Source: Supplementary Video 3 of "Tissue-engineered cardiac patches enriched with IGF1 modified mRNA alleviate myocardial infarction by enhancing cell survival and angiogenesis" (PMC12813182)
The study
The authors differentiate human induced pluripotent stem cells (from cord blood) into cardiac progenitors and cardiomyocytes, grow them on electrospun PLCL/gelatin nanofibre membranes to make cardiac patches, transfect them with modified mRNA (N1-methylpseudouridine in place of uridine) encoding IGF1, and test the patches in a rat model of myocardial infarction.

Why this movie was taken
It belongs to the in vitro tests of mRNA delivery. Human iPSC-derived cardiomyocytes, at day 15 post-differentiation, were given a modified mRNA encoding EGFP with a lipid reagent (MessengerMAX). Green is EGFP made from that mRNA; there is no other marker. Single panel, live cells, fluorescence microscope. The caption does not make clear whether day 15 is the day of transfection or of filming. Time after transfection, frame interval and playback speed are not stated; no clock or scale bar is visible in the first and last frames.

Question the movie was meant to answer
Do the cardiomyocytes make the protein encoded by the delivered mRNA, in which cells and how evenly, and what do the cells do during the recording?

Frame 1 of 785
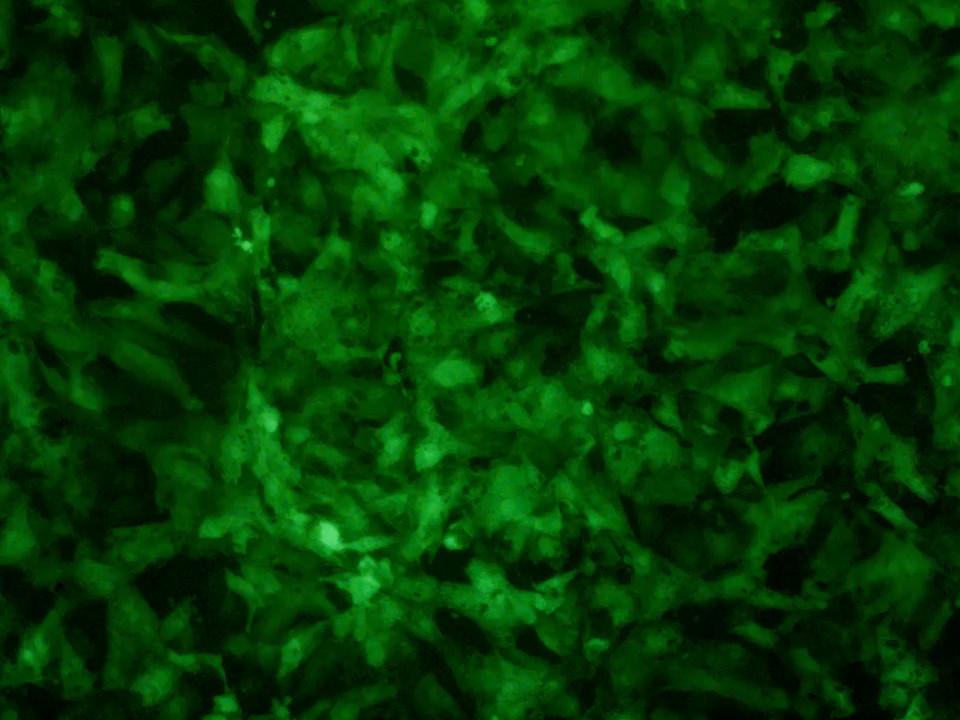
These human iPSC-derived cardiomyocytes form a crowded, multicellular layer and are already translating the delivered mRNA, with EGFP filling the bodies of most visible cells. In other work, lipid complexes like these enter by endocytosis; a small fraction of the mRNA escapes into the cytosol, where ribosomes translate it without nuclear entry, so non-dividing cells can express it. N1-methylpseudouridine, the study's uridine substitute, generally dampens innate RNA sensing that would otherwise shut down translation.

EGFP outlines spindle-shaped, polygonal and broadly spread cells, spread diffusely as expected for a soluble protein. Small unlabelled spots inside some cells are probably vacuoles or other organelles that exclude it. Expression is widespread but uneven: neighbours differ severalfold in apparent brightness, probably through differences in mRNA uptake, endosomal escape and translation, although thick or overlapping cells also look brighter here. A few compact, very bright cells may be rounded or stressed. Dark areas could be untransfected cells or cell-free gaps, and without a cardiac marker some expressing cells could be non-myocytes.

Cardiomyocytes at this stage commonly beat spontaneously, with calcium triggering sarcomere shortening and gap junctions spreading excitation. One frame cannot show beating; the coming frames will test whether EGFP-producing cells contract, and whether together.

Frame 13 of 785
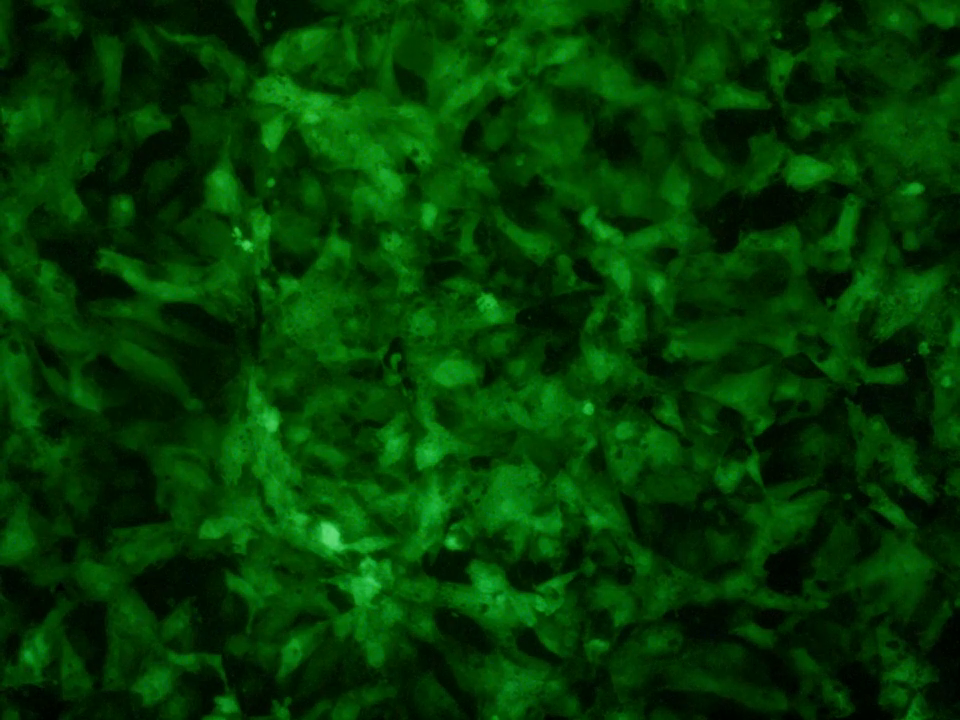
The layer contracts. After a still start, cells across most of the field are pulled abruptly between about frames 9 and 13, and they are near full displacement at the end. The speckled cell shifts toward the large dark gap beside it, and the cells across that gap are drawn in from the other side. Elongated cells in a distant corner of the field move in a different direction again. Each cell moves by less than a tenth of its width, which is why the layer looks almost unchanged at a glance.

A shifting dish would carry every cell the same way, and a focus change would not draw neighbours together, so this is active shortening somewhere in the layer. As known from other work, a rise in calcium lets sarcomeres shorten, and firmly attached neighbours keep the movement small. Cells that move need not all be contracting, because some may be pulled.

EGFP keeps the same cell-to-cell pattern, as expected for a long-lived protein over so few frames.

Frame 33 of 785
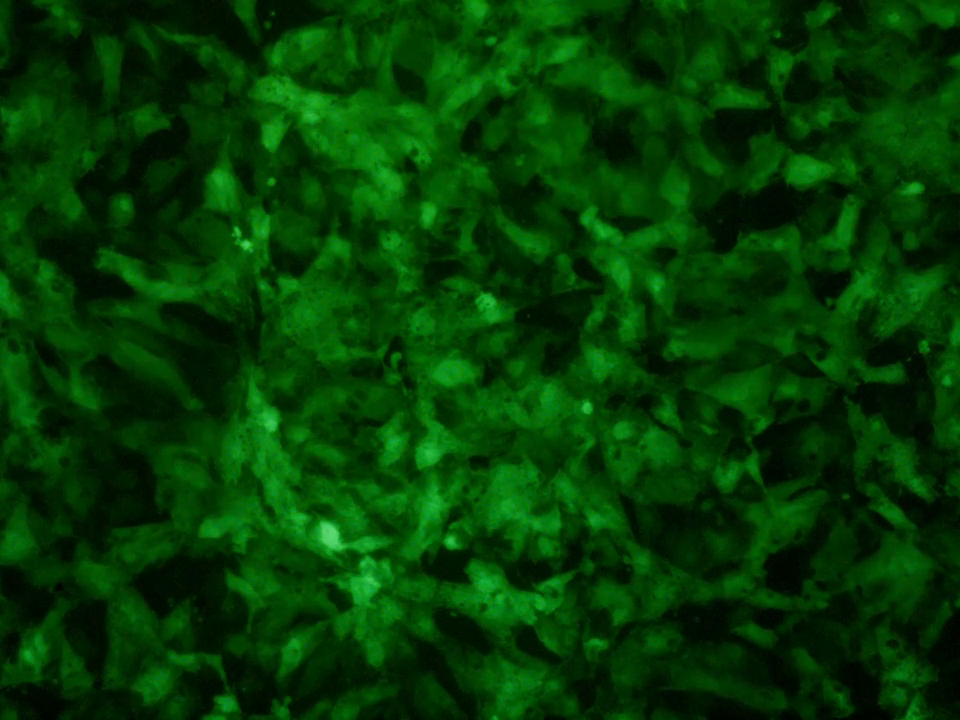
The layer holds its contraction and then relaxes. Most cells stay displaced until about frame 23, then drift back, and by frame 33 they have recovered more than half of the distance. The return is much slower than the abrupt pull at the start, as expected if sarcomeres release gradually while calcium is removed and stretched neighbours recoil. In other human iPSC-derived cardiomyocytes, too, relaxation usually takes longer than contraction (PMC3984432).

Cells do not all follow the same course. The speckled cell is already fully displaced at the start, whereas the angular bright cell keeps moving toward the crowded centre for about another ten frames before it turns back. Some cells are therefore still being shortened or pulled while others hold, which suggests an uneven balance of forces through the layer.

EGFP keeps its uneven distribution; a single brightening of the whole field near frame 21 is an imaging step, not new protein. No cell rounds up, detaches or bursts.

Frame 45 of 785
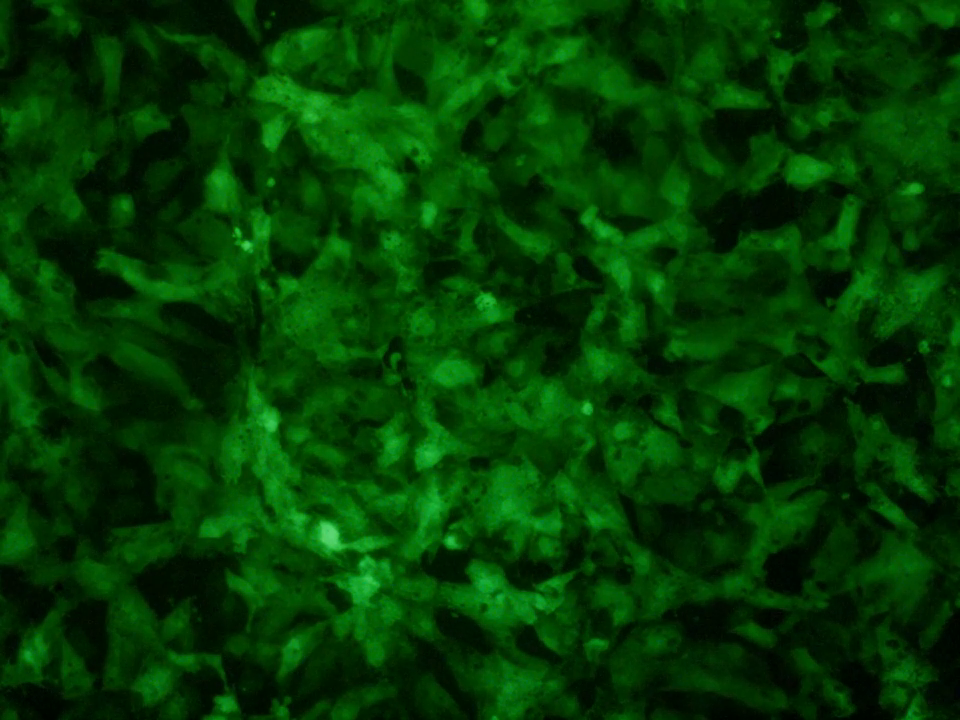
The layer finishes relaxing and comes to rest. Cells recover the last of their displacement by about frame 39, and the speckled cell, the angular bright cell and the gaps between them then keep nearly the same spacing. This is the mechanical equivalent of diastole: calcium is probably low, sarcomeres are relaxed, and attachments hold the cells at their resting lengths. Because the cells return to where they began, the pull is elastic and leaves no lasting deformation.

EGFP also keeps its cell-to-cell pattern: dim cells stay dim beside bright ones, with no sign of the protein spreading between neighbours. That is expected, because EGFP (about 27 kDa) is far too large for gap junctions, so cells could be electrically coupled and still each keep their own pool. Differences in brightness therefore say nothing about whether neighbours are coupled.

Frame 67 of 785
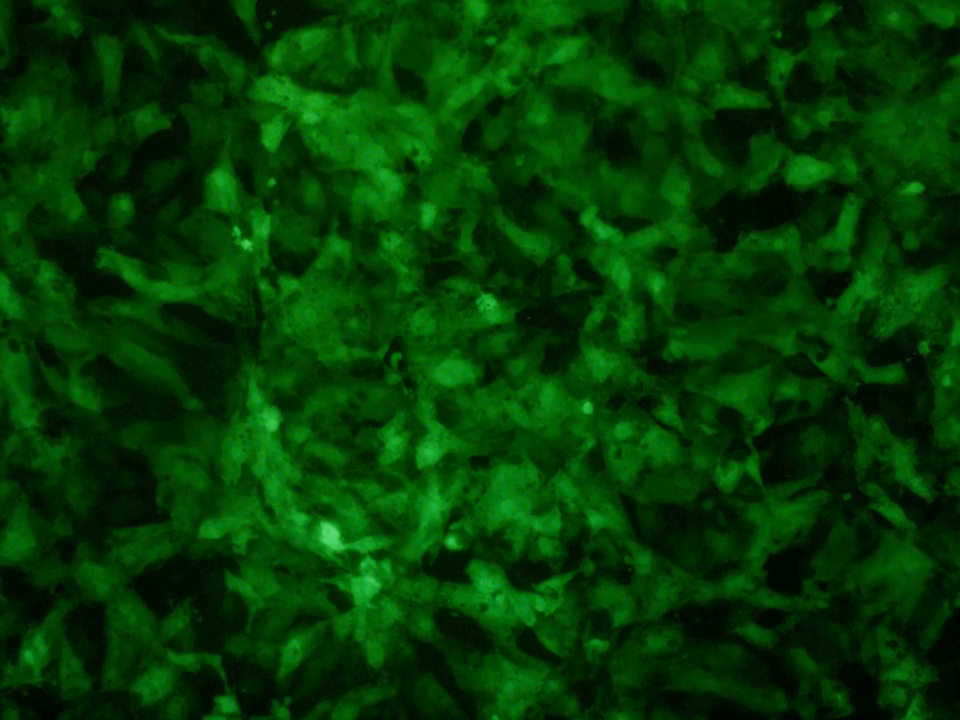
The layer beats a second time. Cells begin to move near frame 51, reach nearly full displacement by about frame 57, and are still held near it at frame 67. They retrace the first beat closely: the speckled cell again moves toward the large dark gap, while the angular bright cell moves the opposite way, toward the crowded centre, so the distance between them shrinks by one to two per cent. The same cells moving along the same paths points to a fixed arrangement of contracting myocytes and attached neighbours, rather than random shifts of the dish.

About 44 frames separate the two beats. That fits spontaneous pacing, although two beats cannot show whether the rhythm is regular, and with the frame rate unknown they give no rate.

EGFP stays in the same bright and dim cells. No bright cell suddenly empties, as might be expected if its membrane ruptured under the pull, so the expressing cells tolerate these contractions.

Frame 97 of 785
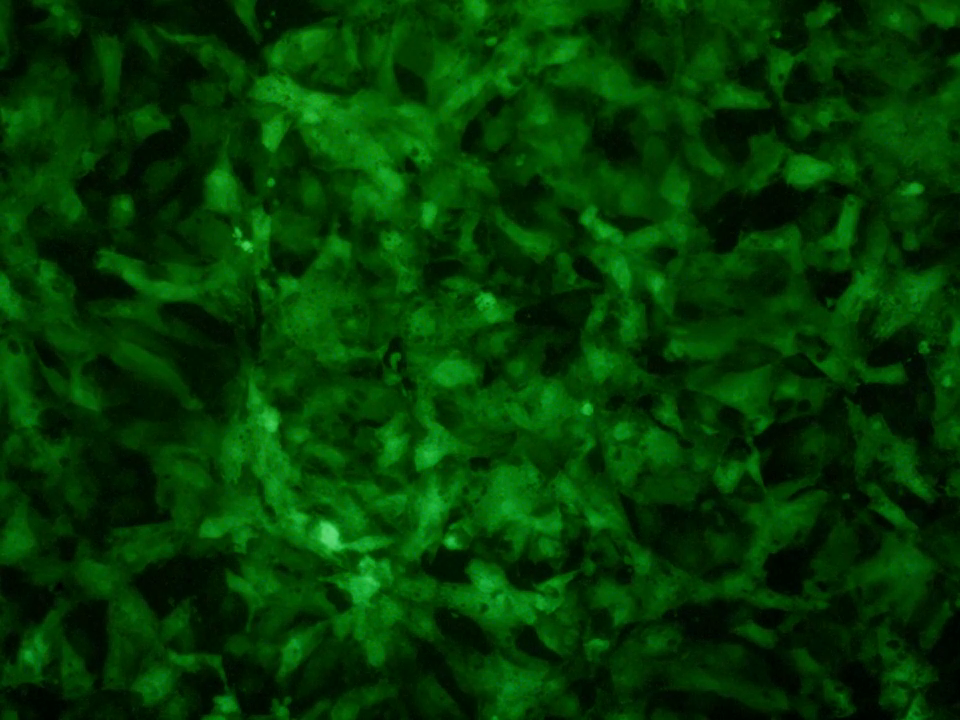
The layer relaxes from its second beat, rests, and begins to move again. Cells drift back from about frame 67 and are close to rest by frame 83. They stay there for roughly a dozen frames, and by frame 97 a small new displacement has started. Each cycle so far has the same phases: a quick pull, a short hold, a slower recoil and a pause. During that pause, as known from other work, pacemaking cells slowly depolarize toward the next action potential; this movie does not report voltage.

The cells come back to their starting positions, and their contacts and attachments keep their layout, so repeated pulling neither loosens nor rearranges the layer.

EGFP remains in the same bright and dim cells, without a visible rise or decline. A stable level can hide continuing translation if the interval is short, or if synthesis roughly balances protein loss and any photobleaching.

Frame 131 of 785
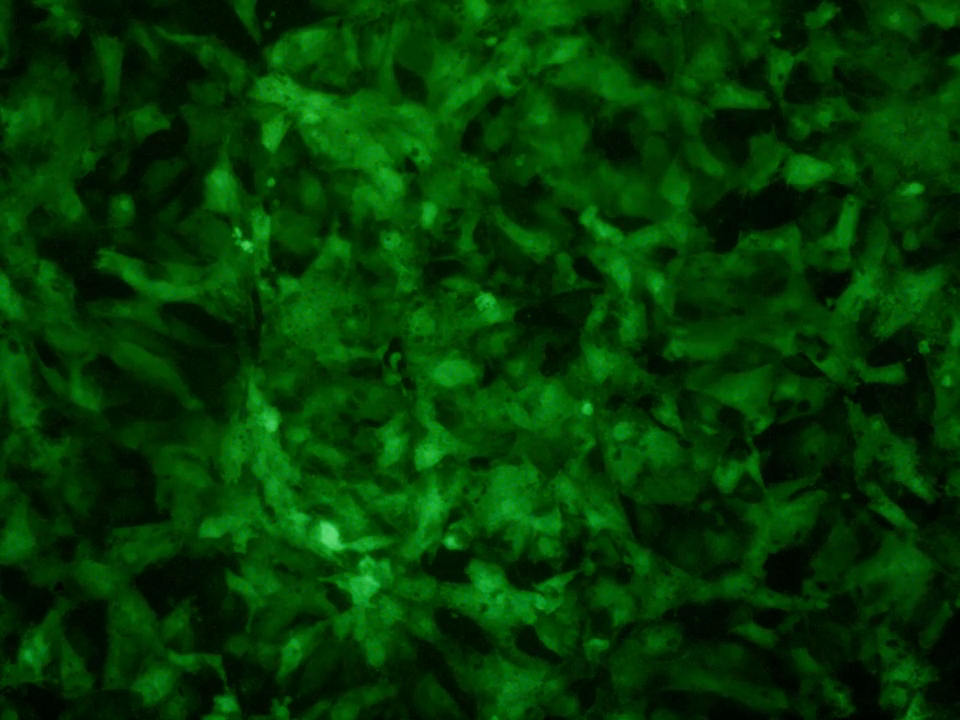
The layer completes a third beat and is at rest at frame 131. Cells reach nearly full displacement at about frames 101 to 103, hold, and have recoiled by about frame 127. The three beats are evenly spaced at about 44 frames and equal in size, so the pacing looks regular and contraction is neither weakening nor building up.

Only if the movie plays in real time at 30 frames per second, which is not stated, would this be about 41 beats per minute. Single human iPSC-derived cardiomyocytes in another study beat at about 12 to 66 per minute (PMC3984432), so that would be an ordinary spontaneous rate. The matching movement of many cells suggests that they share one pacing source through coupling, although passive pulling by contracting neighbours contributes too.

EGFP keeps its uneven cell-to-cell pattern, and no expressing cell visibly detaches or loses its contents, so the layer remains intact.

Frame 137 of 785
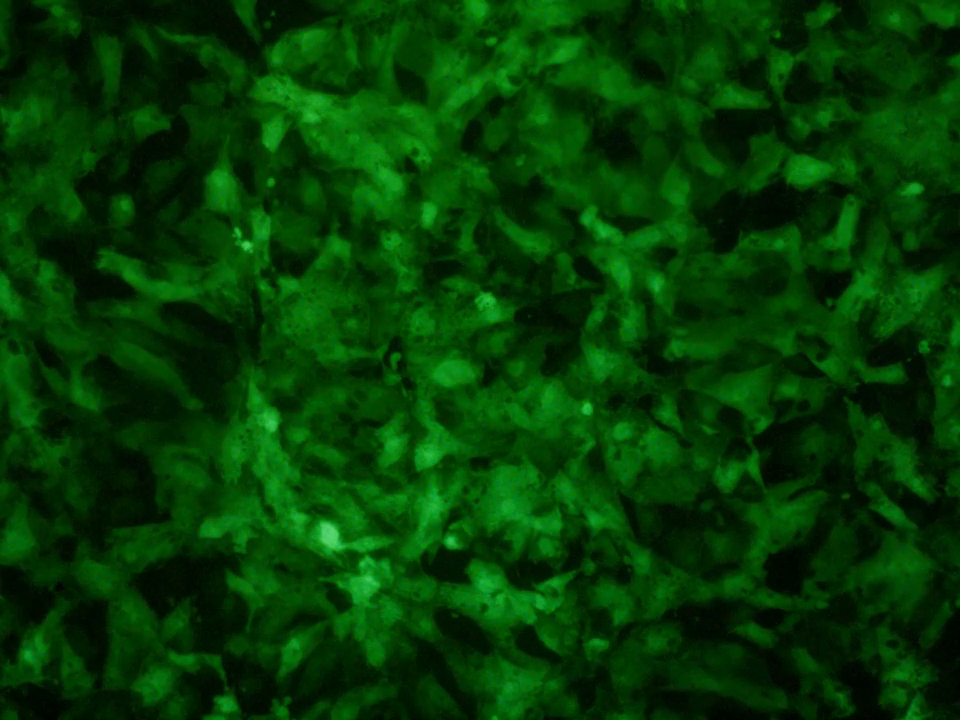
The layer is between beats. The cells drift by only a small fraction of the distance they cover in a contraction, and the elongated cells near the edge of the field, the granular cluster beside them and the speckled cell keep their spacing. Such slow movement fits the end of the pause, with attachments and neighbours settling after recoil, and is not a twitch in its own right.

EGFP brightens by about 5% across the whole field at frames 133 to 135 and has mostly fallen back by frame 137. Cells that share no cytoplasm cannot gain and lose protein together within a few frames, so this is a change in exposure or illumination, not a burst of translation. The ranking of bright and dim cells is unchanged.

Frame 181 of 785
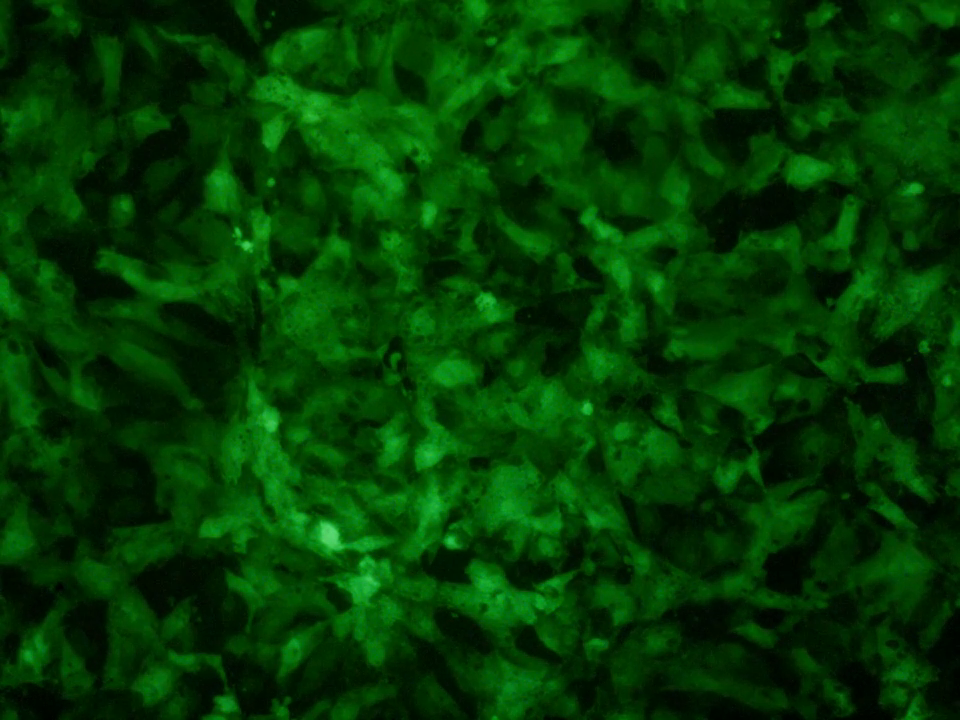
The layer beats for the fourth time and then rests. Cells start to move near frame 141, reach nearly full displacement by about frame 145, and are almost back by frame 171, so they lie near their resting positions at frame 181. The beat arrives on schedule, again about 44 frames after the last, and matches the earlier ones in size.

The movement is strongest in particular patches. Elongated cells in one corner of the field are drawn together, and the cells around the large dark gap beside the speckled cell close in on it, while tissue near the oval bright cell moves only slightly. Active shortening in some patches and passive stretch in others would produce this mosaic, but without a cardiac marker the contracting cells cannot be named.

EGFP stays in the same bright and dim cells, with no leakage, so the expressing cells remain intact through the contraction.

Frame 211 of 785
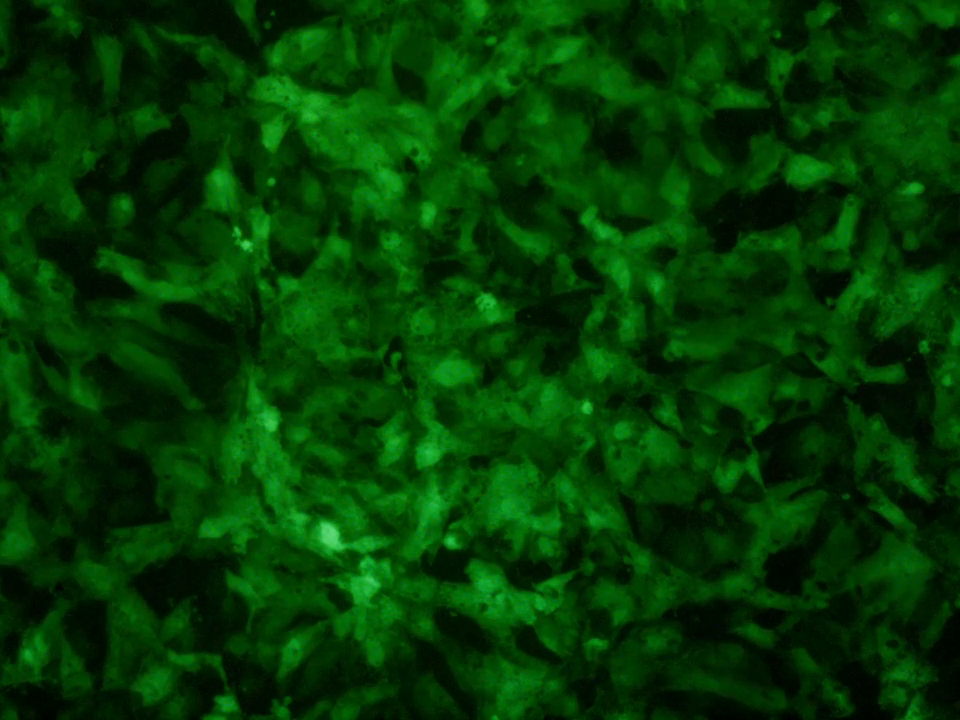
The layer goes through most of a fifth beat. Cells leave rest near frame 185, reach nearly full displacement by about frame 191, and by frame 211 have recovered roughly half of it. The frame thus catches the layer in relaxation, with the speckled cell drifting away from the large dark gap and the angular bright cell drifting back out of the crowded centre. Both cells retrace the paths of their earlier recoils, so the layer still stretches and rebounds like an elastic sheet.

The interval since the previous beat is about 46 frames, close to the earlier spacing, so the pacing remains regular.

EGFP keeps the same uneven pattern, with no cell visibly emptying or detaching. Beating shows that working myocytes are present, but a moving EGFP-positive cell could still be a non-myocyte pulled by its neighbours, and EGFP does not tell the two apart.

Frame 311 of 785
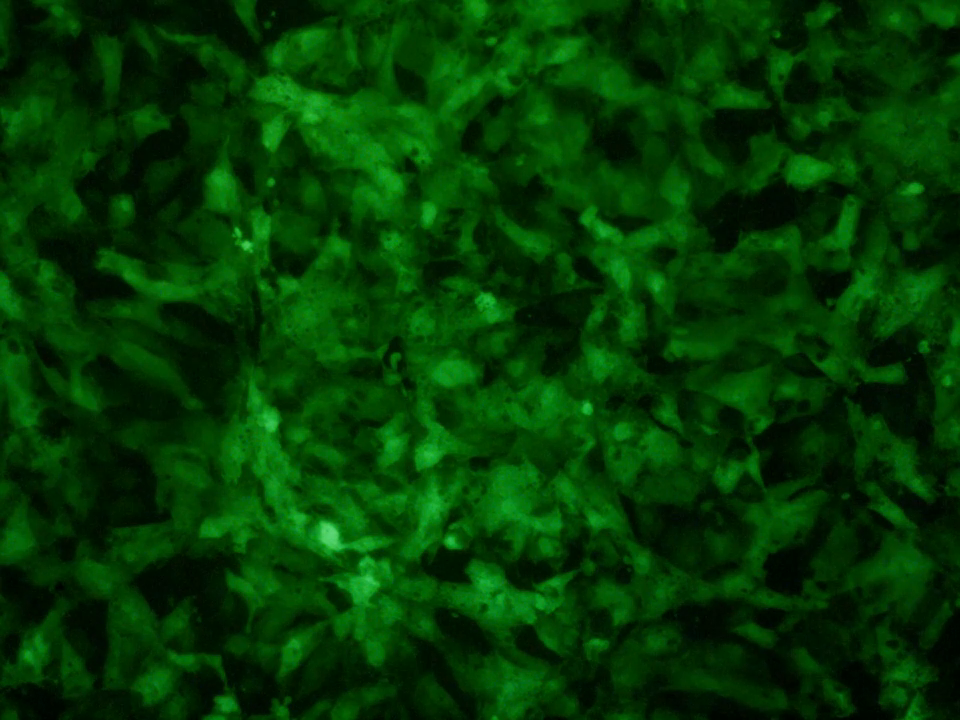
The layer keeps a steady rhythm: it finishes relaxing, beats near frames 233 and 279, and is at rest at frame 311. Each beat repeats the same sequence, with a quick pull, a hold and a slower recoil, and reaches the same size as before. Seven beats now average about 44 frames apart, with none skipped and no extra beat between them. Such regularity suggests one stable pacing source, probably spontaneous depolarization of one or more myocytes with the excitation passed on by coupling, although voltage and calcium are not imaged.

The crescent-shaped gap is distorted with each beat and then recovers. Spaces between cells have not widened and contacts have not been lost, so repeated contraction leaves no lasting strain. The same cells remain bright and dim, without leakage or detachment, which fits a stable EGFP pool in intact cells.

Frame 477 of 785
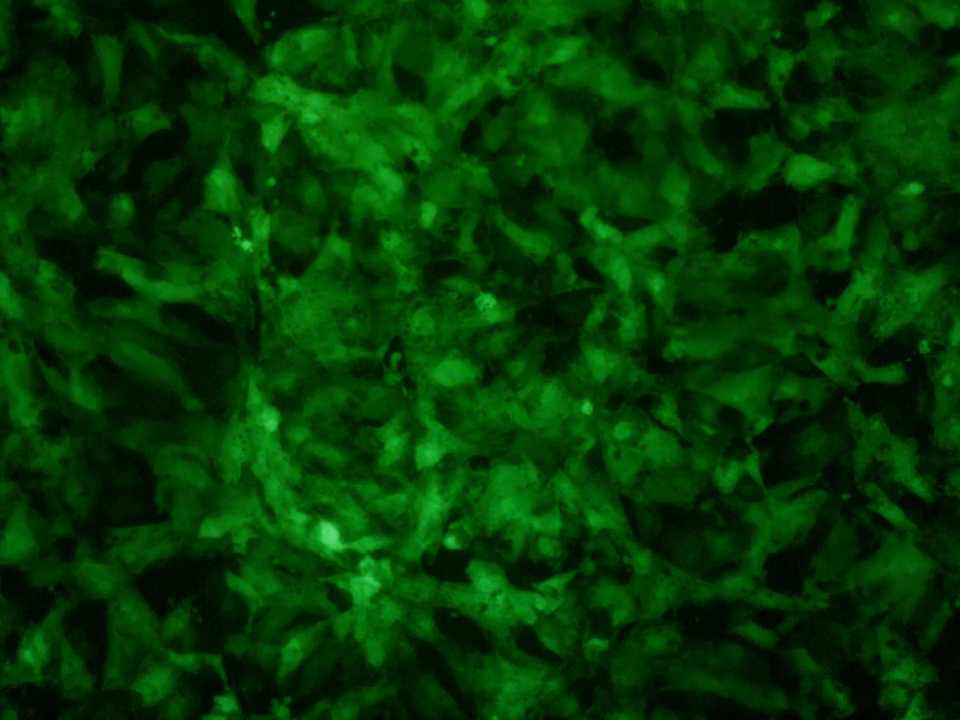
The layer beats four more times, near frames 325, 365, 411 and 453, and at frame 477 it is close to the end of a relaxation. The size of the beats does not change and none is missed, so the cells show no fatigue, arrhythmia or slowing over this longer interval. The crescent-shaped gap is distorted at each beat because the cells bordering it are pulled at slightly different moments, and it recovers as they recoil.

Contraction leaves no lasting mark: gaps have not widened, contacts have not parted and no cell has retracted, so the layer's adhesions carry the repeated load.

EGFP stays in the same bright and dim cells. The whole field is only about 3% dimmer than in the first frames, most simply slight photobleaching or a drift in exposure, so protein loss is not appreciable here. Expression, cell integrity and contractile function are therefore all maintained together.

